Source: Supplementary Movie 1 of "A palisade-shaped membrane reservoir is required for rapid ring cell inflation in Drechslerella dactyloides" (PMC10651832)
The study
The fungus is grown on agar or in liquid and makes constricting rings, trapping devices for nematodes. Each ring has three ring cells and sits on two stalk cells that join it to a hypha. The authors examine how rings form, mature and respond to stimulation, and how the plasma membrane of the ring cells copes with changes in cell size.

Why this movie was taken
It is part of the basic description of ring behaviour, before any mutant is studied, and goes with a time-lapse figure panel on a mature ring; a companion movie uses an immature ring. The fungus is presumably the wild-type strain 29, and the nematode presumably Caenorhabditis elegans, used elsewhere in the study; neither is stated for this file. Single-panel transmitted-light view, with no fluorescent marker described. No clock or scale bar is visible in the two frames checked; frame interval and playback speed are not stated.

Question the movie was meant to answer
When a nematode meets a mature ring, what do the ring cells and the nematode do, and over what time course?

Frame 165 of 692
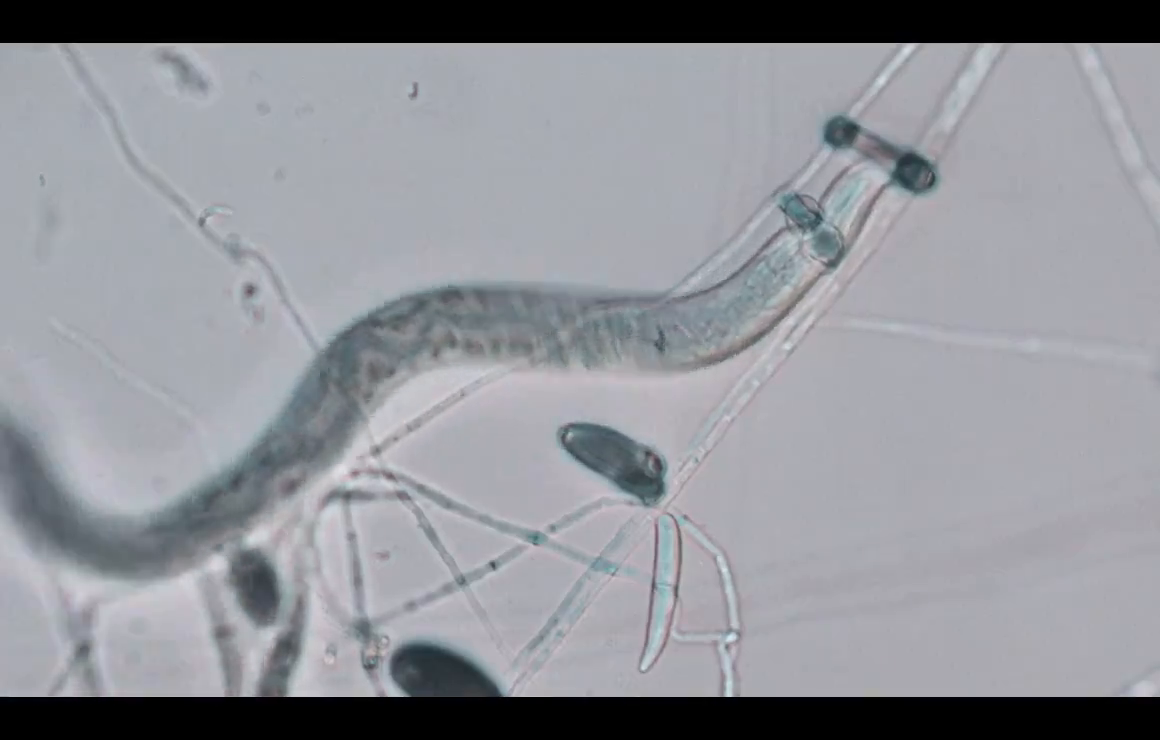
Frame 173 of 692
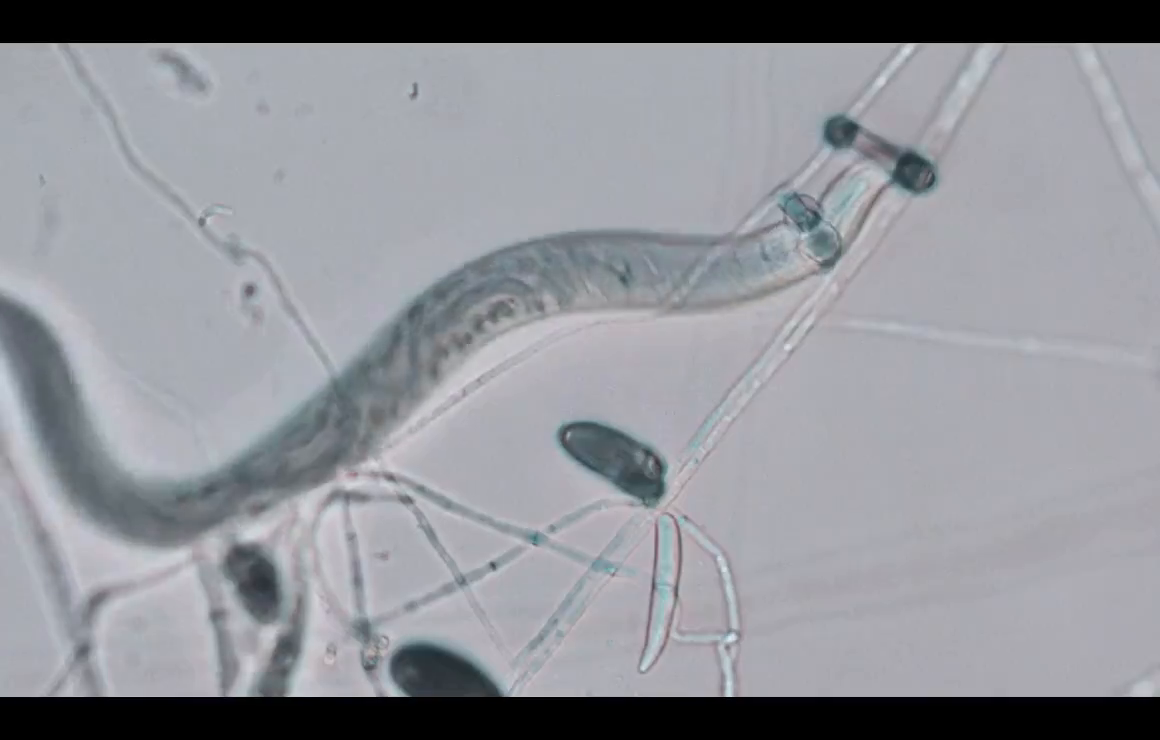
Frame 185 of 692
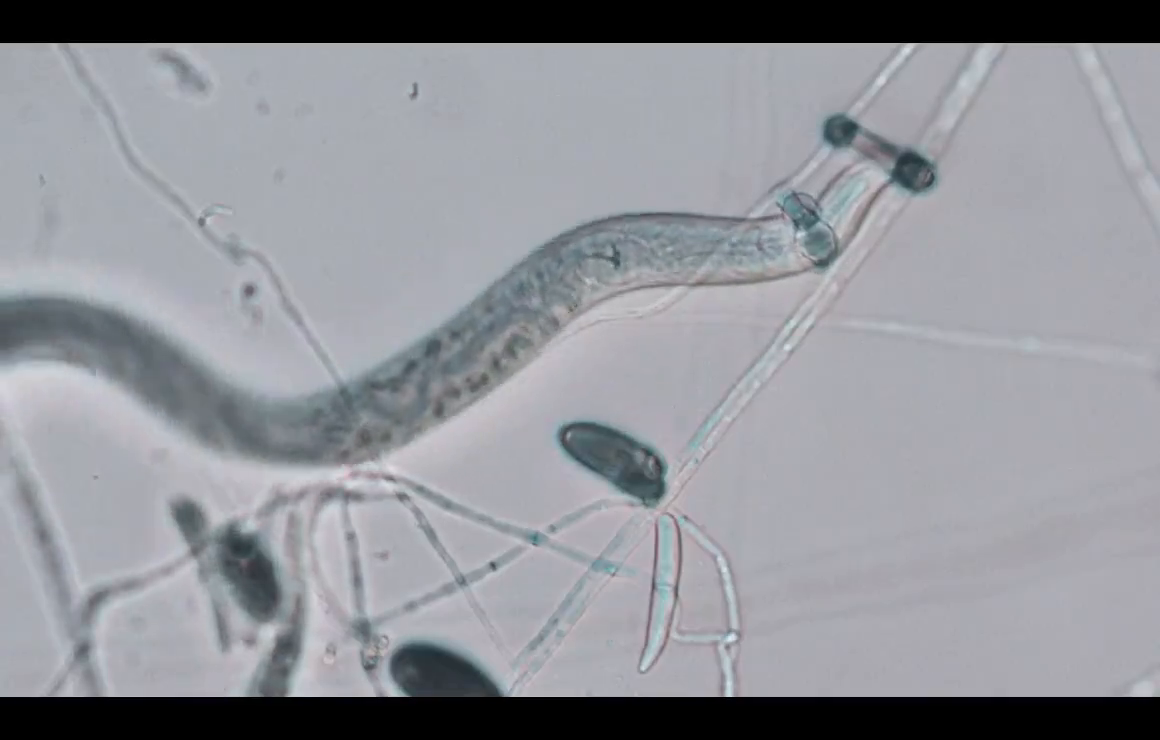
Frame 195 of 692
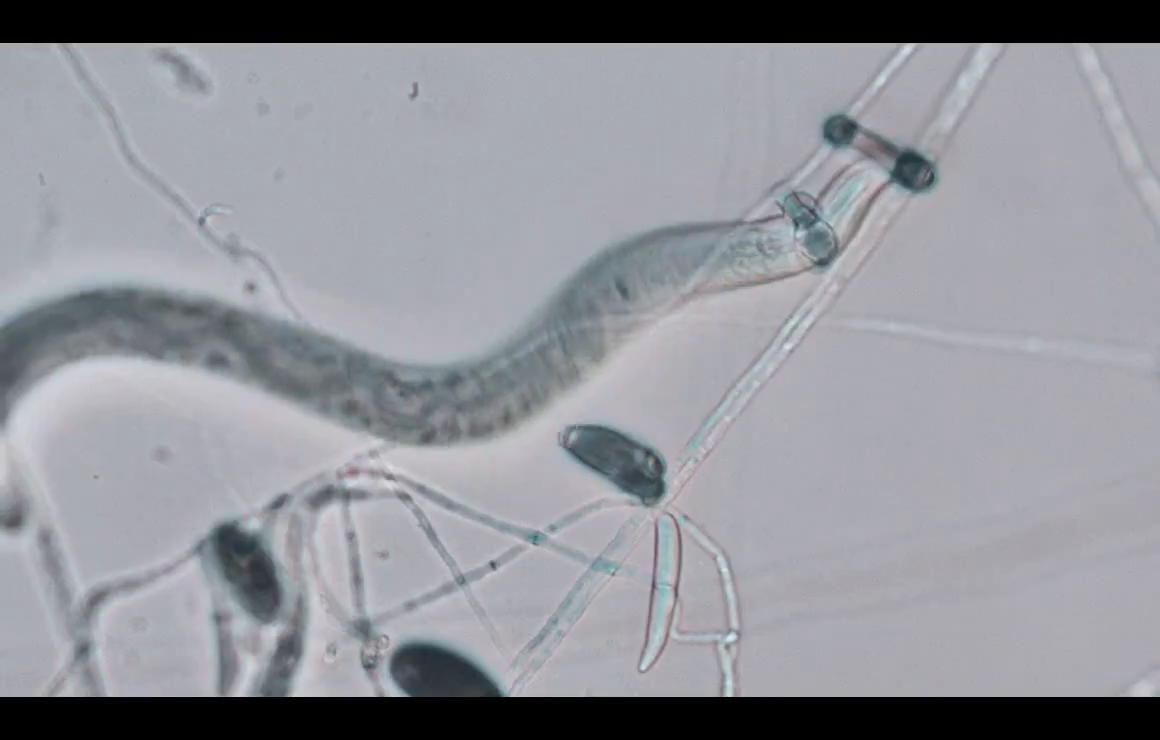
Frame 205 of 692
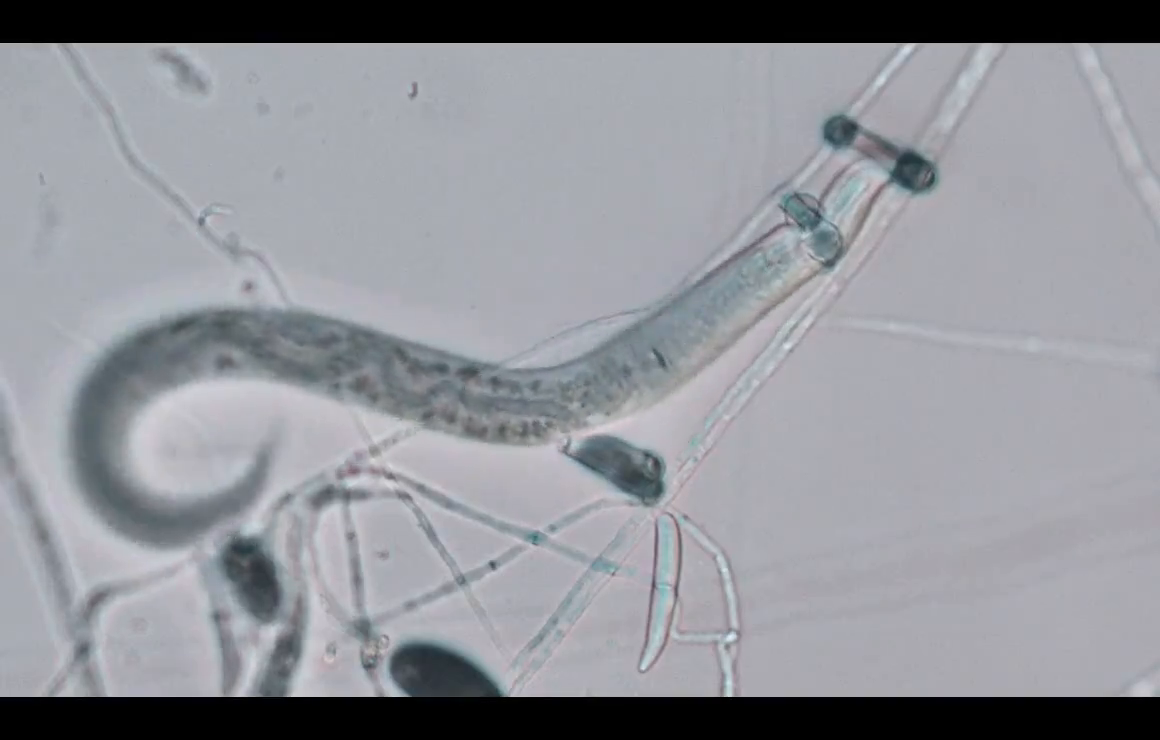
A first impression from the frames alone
Backing away from one trap threads the tail into another, giving capture at both ends. Seen: after the front is clamped, bends travel from tail to head, the tail curls forward past the body and enters the second ring by about frame 245. Further backing feeds more body through until the ring fires at about 609-615. Established: tail-to-head bends accompany backward crawling in C. elegans. Inference: the escape programme, prevented from moving the held head, becomes a tail-first probe of nearby space. Rings spaced closer than one body length could then exploit the prey's escape response. One event cannot show that this is frequent or adaptive.

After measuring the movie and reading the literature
Trapped worm backs its tail into second trap
In one filmed roundworm, held near its head by a fungal snare, backing-up body waves swung the tail round and through a neighbouring snare, which later closed and gripped the body in a second place.

The claim rests on one worm. The tests it needs, reversal-defective worms, counts against ring density and a chance model, cannot be run from these files, and the one comparable movie did not repeat it.

What is seen holds up. The worm is clamped as ring 1 swells between about frames 117 and 137. Before that, bends show no steady direction (24 headward, 34 tailward, frames 1-143). From 143 to 311 they run from tail to head in 75 of 83 overlapping comparisons, with 2 the other way. In a free worm that means backing (established knowledge). The tail curls forward at 199-217, touches ring 2 at 225-231, and its tip is beyond the ring by 233-239. More body passes through in uneven steps. In the last large step the stretch between rings shortens from about 663 to 500 px as the main bend moves headwards. Ring 2 closes at about 607-617 and pinches the body, so the worm was inside it. It grips well forward of the tail, so 'both ends' is too strong.

What is not seen: direction at 312-486, where tracing failed, so 'further backing' is only partly shown. Brightness at ring 2 also changes when the worm merely presses on it, so firing is read from shape.

The cause is inferred. Backing with a held front very probably moved the tail, but several rings lie within a body length, so chance contact explains where it went. 'Probe' and exploitation of the escape response are untested. In Movie 5 a held worm also brings its tail beside a neighbouring ring without entering; its waves are mixed (28 headward, 36 tailward in all tracked frames; 11 to 4 headward at 65-95). Second capture occurs in 0 of 4 other worm movies, of which only two show a ring closing.

The source paper prints the end state: Fig. 1e, a nematode caught by three rings; Fig. 1k, several inflated rings on trapped worms. Fig. 1m stops just before tail entry. The text passages read do not mention it. The Supplementary Information PDF was not opened. Backing on head touch, and its value against these fungi, is known (PMC3614513); PMC3266163 could not be opened, so novelty is uncertain.

What remains new is one filmed order of events for a known outcome: a modest new case of a known kind.

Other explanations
1) Any strong bending of a held worm would do it; backing is not needed. For: Movie 5's worm brings its tail beside a neighbouring ring, before its ring fires, with mixed wave direction. Against: near-unanimous headward direction at entry in Movie 1. About 20% for Movie 1; for the general claim it cannot be told from backing.
2) Passive swing, or drag by ring 1 or hyphae. Against: ring 1 hardly moves and bends travel far along the body. For: later feeding at 312-486 is unmeasured and could be partly elastic unfolding. About 3% for entry; open for that later stretch.
3) Tail passes over or under ring 2. Against: tip on the far side and pinching at closure. Below 2%.
4) Tail aimed at the ring. No evidence either way. Below 5%.
5) Drift, splice or duplicate artefact. Duplicates exist but create no direction. Below 2%.

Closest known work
Nearest opened: PMC10651832 (source; passages and Figs 1, 4): same end state, several rings on one worm; differs in giving no sequence or direction. What is left as new is the filmed order in one worm: front held, headward waves, tail entry, feeding, second closure.
PMC3614513 (opened, passages): head touch gives backing then an omega turn; coordinated backing raises the chance of escape from constricting-ring fungi. Nothing in the passages read on backing after capture; its omega bend starts at the head, unlike the tail-led fold here.
PMC3266163 (Maguire 2011): tried, not in the open collection, unread; the likeliest place for a prior report.
PMC6062986, PMC9769606, PMC10607529: openings only, nothing on double capture.

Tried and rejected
Entry at 245 rejected: tip beyond ring 2 by 233-239. Movie 5 tracking crashed; the repeat lost frames 95-125 and gave mixed signs. I had described Movie 5 as head-to-tail before firing; that omitted the 11 headward/4 tailward at 65-95, and is withdrawn. Inter-ring tracing failed for 257-486. Lower-left ring as an earlier tail trap: the body overlies it, then comes away, no firing. A chance estimate from Fig. 4d density was dropped, scale uncertain. Searches found no tail-first second capture; older and non-open work was unreadable.

